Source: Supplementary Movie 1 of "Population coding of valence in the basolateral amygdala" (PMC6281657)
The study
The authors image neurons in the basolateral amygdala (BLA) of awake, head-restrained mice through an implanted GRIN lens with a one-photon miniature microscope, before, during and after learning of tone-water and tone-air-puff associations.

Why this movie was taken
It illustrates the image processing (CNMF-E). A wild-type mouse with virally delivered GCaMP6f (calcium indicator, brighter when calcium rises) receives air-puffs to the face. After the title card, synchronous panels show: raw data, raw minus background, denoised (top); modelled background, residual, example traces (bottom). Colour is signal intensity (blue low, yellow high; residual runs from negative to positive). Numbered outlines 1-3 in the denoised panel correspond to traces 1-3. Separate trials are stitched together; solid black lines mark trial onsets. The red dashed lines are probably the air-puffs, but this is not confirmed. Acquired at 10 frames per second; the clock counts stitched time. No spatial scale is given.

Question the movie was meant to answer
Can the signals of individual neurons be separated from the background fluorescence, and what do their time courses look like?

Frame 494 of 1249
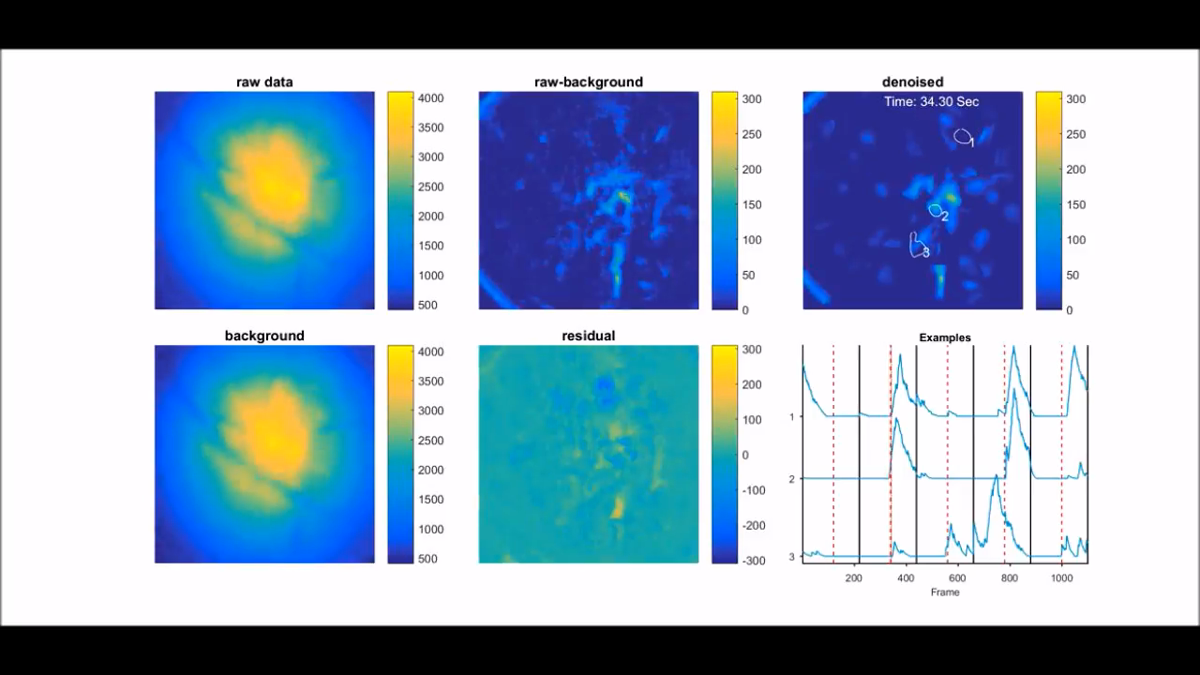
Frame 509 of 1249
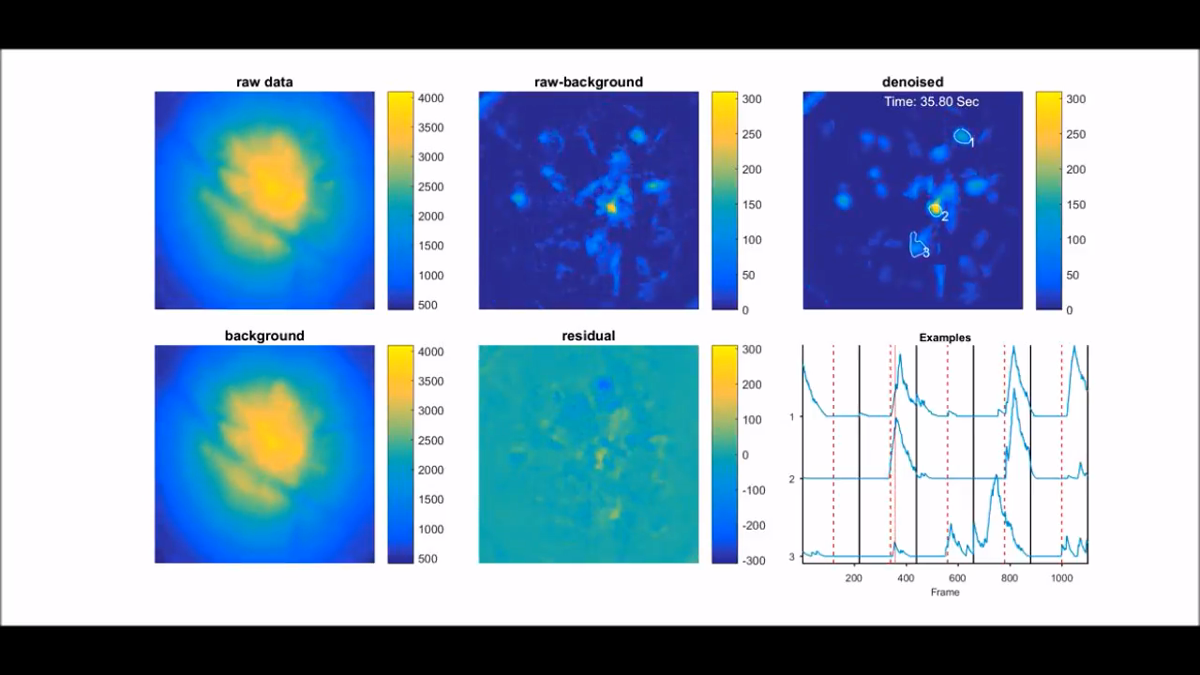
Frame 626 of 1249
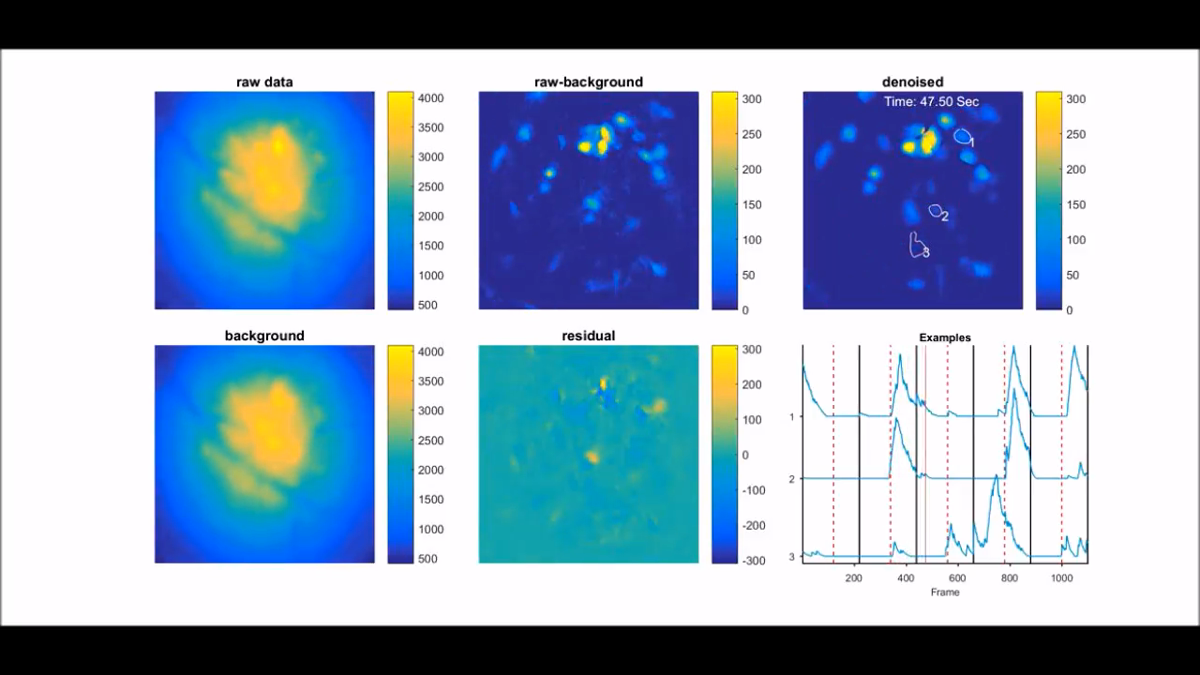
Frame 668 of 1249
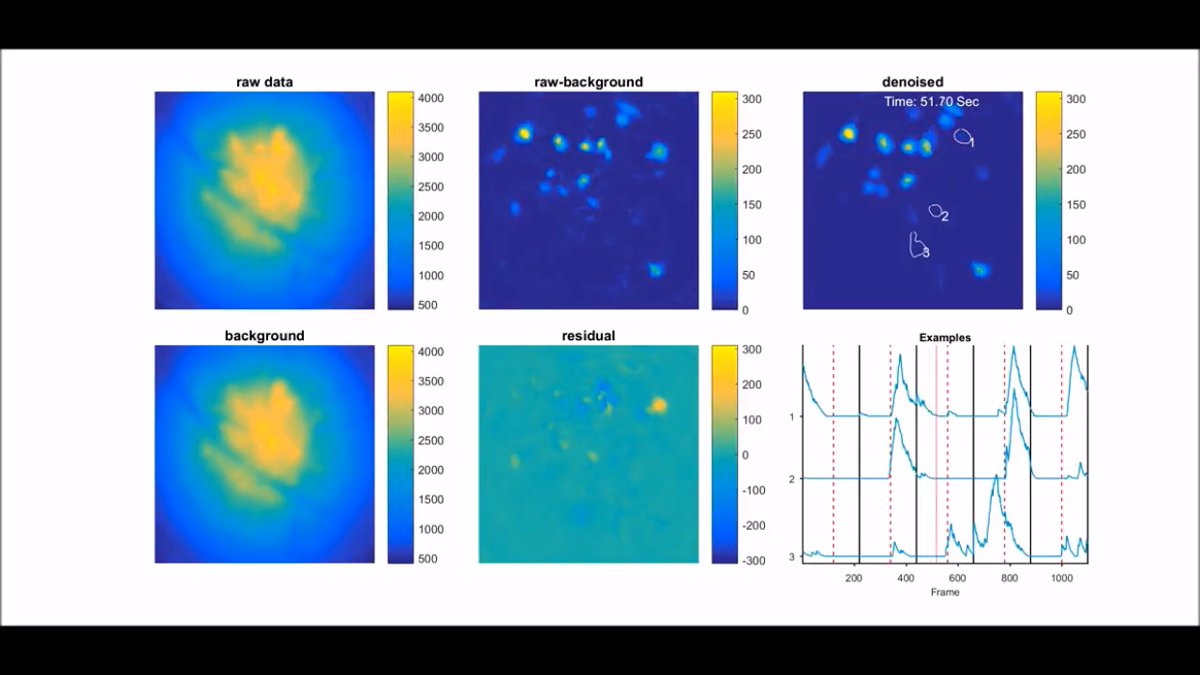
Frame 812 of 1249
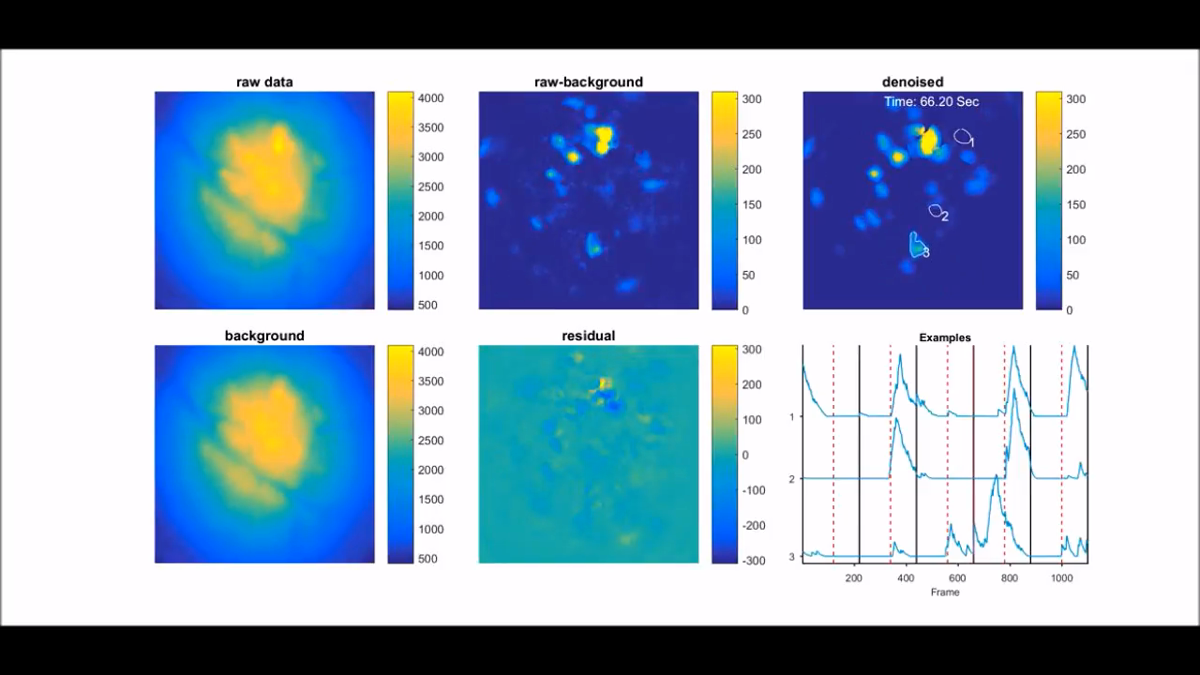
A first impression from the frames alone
Neuron 1 follows the field-wide surge rather than the dashed line. Seen: neuron 1 starts rising within about half a second of a field-wide brightening on trials 2, 4 and 5. On the fifth trial the surge, and neuron 1 with it, lags the line by about 2 s. Neuron 1 stays flat on trial 1 (background rise about 6%, at 14.8 s) and makes only a small bump on trial 3 (almost no surge). Inference: the cell may be recruited by a thresholded network or arousal event that the puff triggers variably, not by direct sensory input. A focus change could also produce the surge, but it would not easily give a compact soma that keeps climbing for seconds after the surge subsides.

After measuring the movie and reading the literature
One amygdala cell tracks surge, not puff
In one of five air-puff trials in one mouse, an amygdala neuron labelled puff-responsive rose about two seconds late, together with a field-wide brightening, although an image jolt suggests the puff came on time; a second labelled neuron did not rise at all on that trial.

The decisive evidence is one trial of five, in one mouse; nothing in the other two movies can test it, and no eye, pupil or reference-colour record accompanies this session.

A cell driven by an air-puff should rise at a roughly fixed delay. Neuron 1, labelled "air-puff-responsive" by the authors, does so less well than it follows a whole-field brightening. The brightening reaches half height 0.13, 0.24 and 1.45 s after the puff line on trials 2, 4 and 5; neuron 1 reaches half height at 1.95, 1.61 and 2.92 s. The spread is 1.3 s against the puff and 0.4 s against the brightening. The rise survives as local contrast in the raw panel, away from clipped pixels, so it is not leakage.

A small jolt of the image, probably a flinch, marks all five puff lines, ranking first (tilt) and second (shift) of 68 possible phases. It is weakest in shift on trial 5, so a weak or late puff there is unlikely but not excluded.

Several measurements go against a simple reading. The trial-1 "surge" is mostly movement. A clean 9.8% brightening at 70.5 s, nearly as large as trial 5's 11.4%, leaves neuron 1 flat, though 8 of 48 other spots start then. Trial 3 gives a small bump with no surge. Neuron 2, the other labelled puff cell, stays flat on trial 5. Whether the group as a whole starts with the surge is uncertain: 9 of 48 spots begin 1.5-3 s after the trial-5 puff versus none before in the background-subtracted panel, but only 5 versus 3 in raw contrast, and 2 versus 2 at a stricter threshold.

The best account, at even odds, is that the puff sets off a network event of variable delay that includes neuron 1. A spontaneous surge falling near an ineffective puff is the main rival. Arousal is untested, and a threshold on surge size is not supported.

The paper averages puff responses (Fig. 1f; Fig. 3) and tests a 1-s window; none of the figures opened shows single-trial puff timing against background. BLA ensemble activation varying with the animal's reaction is known, and neuropil bursts leading somata are known in striatum. What is left as new is one cell's timing on one trial: a small lead, checkable in the authors' ten-trial recordings with the eye video they synchronised to imaging.

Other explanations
1. Coincidence: a spontaneous or second-movement surge near an ineffective puff on trial 5. FOR: steps of 6.3% and 9.8% at 63.6 and 70.5 s without a puff; 8 of 48 spots start after the latter; tilt stays raised to +1.1 s on trial 5; neuron 1 was active before the movie began. AGAINST: all 3 full rises within the movie start within about 2.1 s of a puff. 30%; n=1 cannot separate it from the favoured account.
2. Late or weak puff on trial 5. FOR: shift at that line is the weakest of five (0.33 px). AGAINST: tilt twitch at the line; stated onset. 8%.
3. Focus or brain movement. FOR: explains most of trial 1; twitches at every line; an axial shift without lateral shift cannot be excluded without a reference colour. AGAINST: surges on 2, 4, 5 scale with F; compact soma rising 3 s. 5% for neuron 1.
4. Background leakage (CNMF-E). FOR: distorted residual at 78.6 s; population counts differ between background-subtracted and raw contrast. AGAINST for neuron 1: raw contrast. 3% for neuron 1, more likely for some other spots.
5. Direct drive at fixed latency. FOR: trials 2 and 4 and the trial-3 bump are compatible. AGAINST: trial 5; no response on trial 1. 4% as sole cause; a contribution is not excluded.

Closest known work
Nearest: PMC6450685 (opened in passages). BLA miniscope imaging; ensemble activation correlates with the animal's response to noxious stimuli; facial air-puff among stimuli; BLA activity did not correlate with exploratory locomotion. Left as new: timing of a single BLA cell against a background surge separated from the puff, on 1 trial.
PMC6338468 (opened in passages): field-wide neuropil bursts in striatal cholinergic interneurons lead somata (about 2 s on average) and decay faster. Same order of events; differs in region, cell type, no puff.
PMC5871355 (opened in passages): CNMF-E and the out-of-focus origin of background; differs in not using background to predict latency.
PMC10238096 (search abstract only): cortical neuromodulatory axons track arousal; analogy only.
PMC5054305 (opened, keywords unmatched; abstract): primate amygdala cells respond to facial touch and to producing facial expressions.

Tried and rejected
- Surge-size threshold: rejected as sufficient (9.8% at 70.5 s leaves neuron 1 flat; trial 5 is 11.4%).
- Trial 1 as sub-threshold surge: rejected, mostly tilt and shift. Registration was calibrated: applied shift (0.5, -0.7) px returned (-0.44, 0.58), the expected opposite sign.
- Late puff on trial 5: disfavoured, not excluded.
- Leakage or saturation at neuron 1: rejected by raw contrast.
- My first claim that the whole group starts with the trial-5 surge: narrowed, because it depends on threshold and weakens or fails in raw contrast. The 48 spots are local maxima, not the paper's ROIs.
- First onset histogram mixed in already-active cells and brief leakage.
- Ten searches found no BLA report tying one cell's puff latency to a background surge; open papers, titles and abstracts only.

